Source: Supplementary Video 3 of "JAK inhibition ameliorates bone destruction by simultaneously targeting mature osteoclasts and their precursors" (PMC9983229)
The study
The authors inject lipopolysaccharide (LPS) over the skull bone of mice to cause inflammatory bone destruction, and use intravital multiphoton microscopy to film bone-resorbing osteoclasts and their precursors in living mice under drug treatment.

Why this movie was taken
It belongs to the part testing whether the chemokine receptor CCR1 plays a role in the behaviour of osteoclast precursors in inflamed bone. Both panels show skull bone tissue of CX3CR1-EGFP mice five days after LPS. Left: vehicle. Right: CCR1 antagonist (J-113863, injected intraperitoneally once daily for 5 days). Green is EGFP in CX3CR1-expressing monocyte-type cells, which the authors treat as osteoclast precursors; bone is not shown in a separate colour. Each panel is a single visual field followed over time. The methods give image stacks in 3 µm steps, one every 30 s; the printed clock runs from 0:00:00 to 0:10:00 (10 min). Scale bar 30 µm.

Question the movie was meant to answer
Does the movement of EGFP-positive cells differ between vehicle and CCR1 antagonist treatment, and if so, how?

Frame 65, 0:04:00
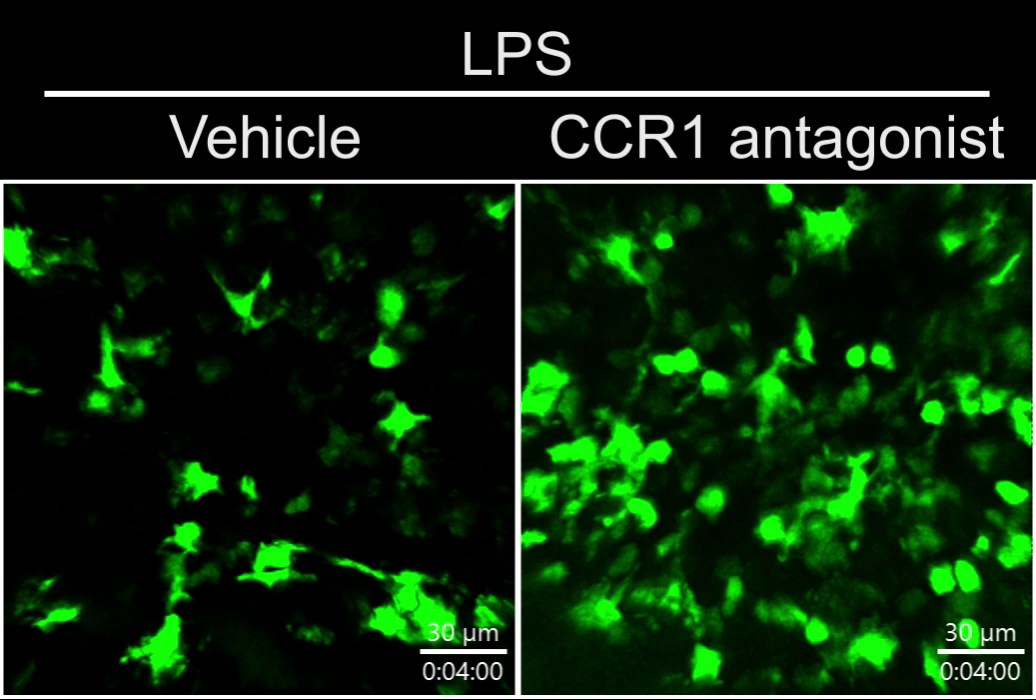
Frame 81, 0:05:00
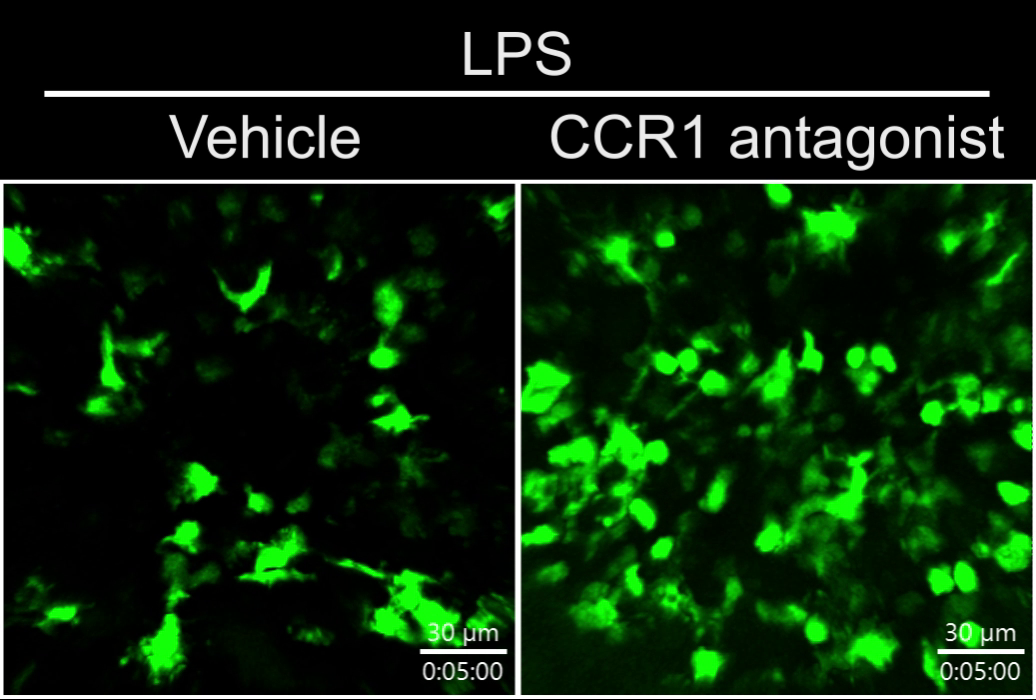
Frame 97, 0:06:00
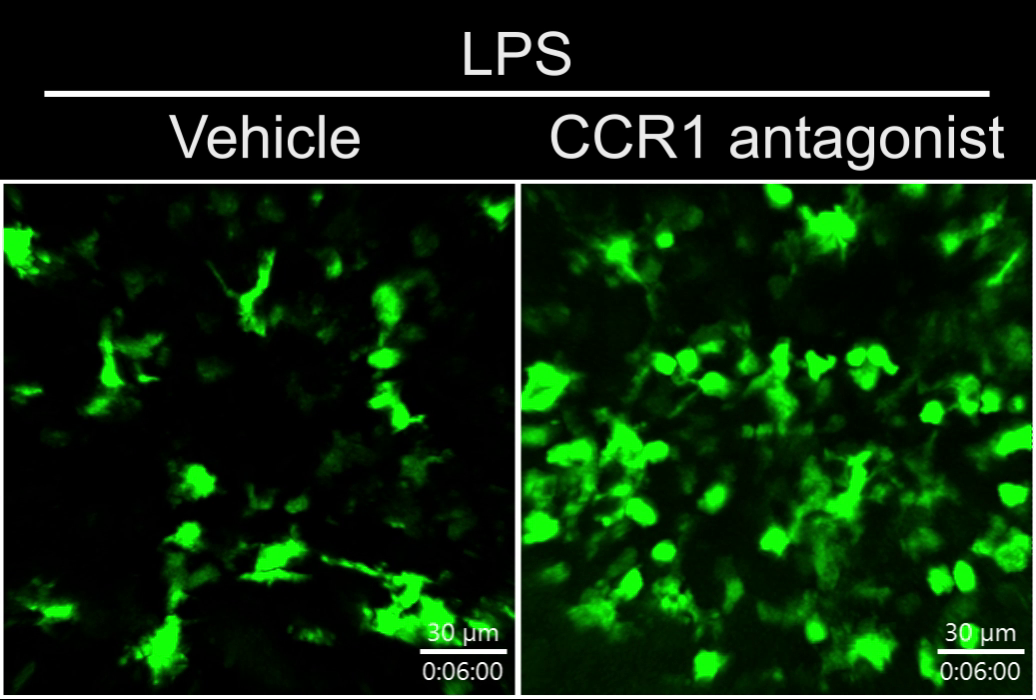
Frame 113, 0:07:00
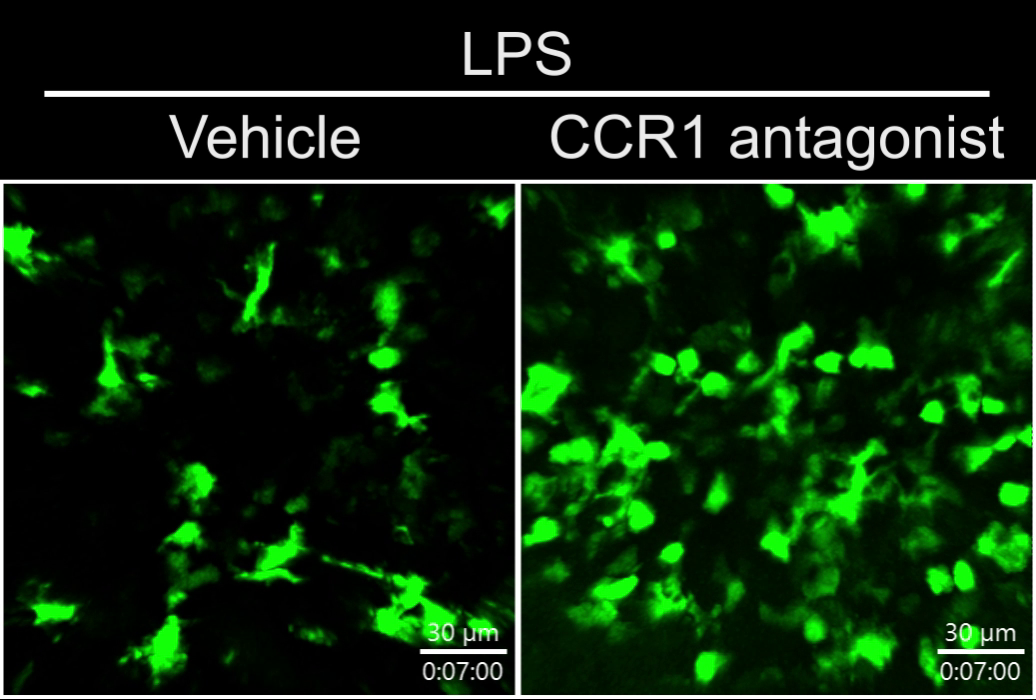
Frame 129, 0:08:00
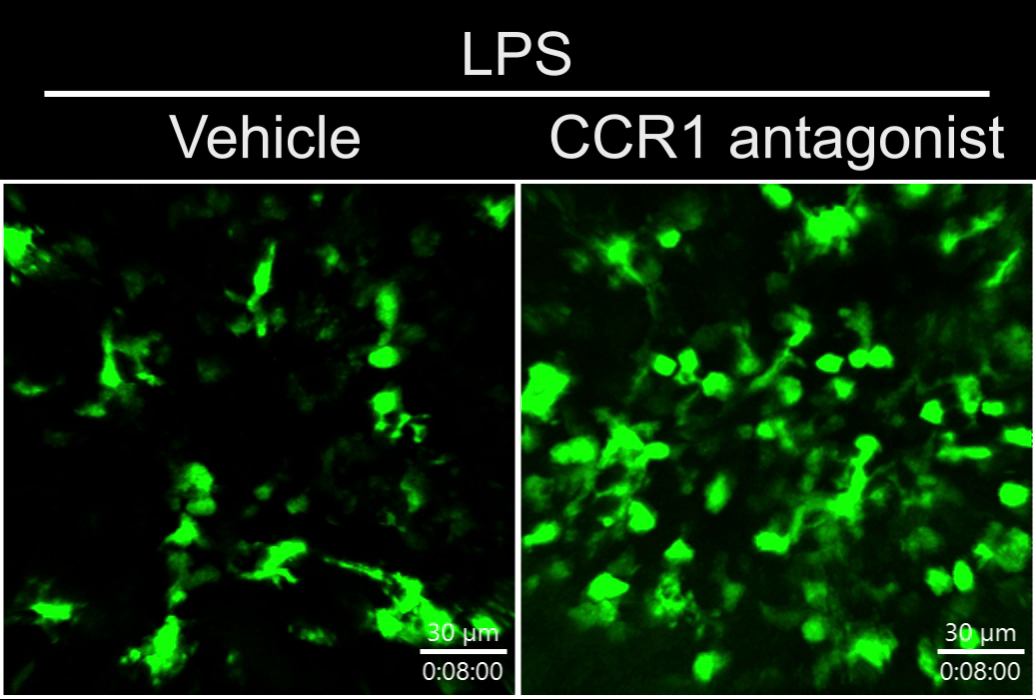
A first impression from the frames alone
The arched process may be a tether drawn out when a compact cell touches the branched cell and then backs off. Frames: the compact cell approaches the branched cell until about 0:03:00, stretched toward it. It then sits about 5 µm further back from about 0:05:00. A smooth arched process becomes clear across that gap and stays to the end. The order is approach, touch, retreat, link, so the link could be a pulled-out membrane tether or nanotube-like bridge and not a process that grew out to find a cell. Known from other work: membrane nanotubes between myeloid cells can form when touching cells move apart, and they have been linked to osteoclast precursor fusion. Inference: this could be an early step of pairing that is not yet fusion. A process rising into focus would look similar.

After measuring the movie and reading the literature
The supposed tether existed before the cells touched
In the one event filmed, a round immune cell comes up to an arm of a branched cell, steps back and stays close, but that arm was already there before they met, so the contact did not pull it out.

What could not be tested comes first. There is one event, no z-stack and one colour, so contact in depth, membrane continuity and transfer are all open.

The claim was that a smooth arch between a compact and a branched cell was drawn out when the two touched and parted. A pulled tether must be absent before contact.

The compact cell's movement is real. Over 21 time points, with drift of at most half a pixel, it closes from 22.9 to 11.4 µm from the arch root by 2.5 min, retreats to 17.5 µm by 4.5 min, and stays at 17-18 µm until 10 min.

The arch does not come after that. A process already runs from the branched cell in 4 of 4 time points before the touch. Traced between fixed end points, it lies within a median of 0.7 µm of its later course in 21 of 21 time points. Its dimmest point along that course is 77-91 before contact, even with no position tolerance, while the same line placed at 2,000 random sites per frame gives a median of 11 and reaches the observed value in only 0.5-1.3% of sites. So the test can detect absence, and it finds presence.

Several results lean the other way. The course is dimmer before contact (77-91) than at 4.5-8.5 min (119-153). The visible stretch between the two bright bodies grows from 13.7 to 22.7 µm during the retreat. And a light touch as early as 1.0 min is possible, where the bottleneck rises to 99. But 0 and 0.5 min are clearly before contact, with dips of 11-25, and the process is there. I infer that the compact cell covers and then uncovers the process, while its fanned foot becomes a smoother, brighter arch by remodelling or focus.

The last micron or two is unresolved. At 4.5 min a dip to 69-70 separates the free tip from the compact cell, but a few rows higher it is only 124; neighbouring cells that look separate can be as bright between them. A very short tether there is possible, about 5%.

In Video 2, branched cells with processes are visible from the start in the LPS-vehicle panel, so such arms also occur without the antagonist; events were not counted.

The paper plots speed and bone adhesion, and shows no cell-cell contacts in the figures and passages checked. The nearest paper, PMC5788888, already describes nanotubes made by dislodgement. This movie does not add a case, so I score it low.

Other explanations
1. Whole arch is a tether drawn out by the retreat. For: visible stretch grows 13.7 to 22.7 µm at 2.5-5 min. Against: present before contact in 4 of 4 points on the same course. About 2%.
2. Short tether (about 2 µm or less) only at the junction of process tip and compact cell. Not excluded: at 4.5 min the gap falls to 69-70 at the free tip but only 124 at y=532. Brightness cannot decide: 4 neighbour pairs that look separate have bottlenecks of 42-146 at 3 min, and two of them followed over time reach 91-255, some perhaps touching. About 5%.
3. Focus change. Not needed for the origin of the process; could explain its brightening and smoothing. Untestable without z-stacks.
4. Overlap in projection with no touch. Open. Lasting closeness for 5 min mildly favours contact but does not show it.
5. Early fusion. No merging of bodies seen; transfer untestable with one colour.

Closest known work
Nearest: PMC5788888 (opened, passages). It names 'cell dislodgement' (touching cells separate, leaving a membrane thread) and 'protrusion elongation' as nanotube routes, thin (<0.7 µm) and thick (>0.7 µm) macrophage types, and says macrophage nanotubes had not, to its authors' knowledge, been seen in vivo. Same: the proposed order. Differs: here the process comes before contact, so nothing is left as new on tether formation.
PMC8429379 (opened, passages): osteoclast precursors form abundant nanotubes before fusion; this movie shows neither.
PMC6443987 (opened, passages): intravital bone imaging; osteoclasts touching osteoblasts take dendritic shapes with synapse-like projections; different partners.
PMC7938889 (not opened, abstract): osteoclast fission into osteomorphs; a different event.

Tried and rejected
Bottleneck brightness as a test of continuity: rejected, since separate-looking neighbours overlap the link's range. Fixed-row peaks and the tip-finder: unreliable once the compact cell entered the window. Ridge-width census: script error, not rerun. Width (3.1-5.9 µm before, 2.8-3.8 µm after) is not used against a nanotube, since blur is unknown and thick nanotubes exceed 0.7 µm. The four hand-placed control lines of a check, one of which crossed bright cells (mean 136), were replaced by 2,000 random placements per frame.

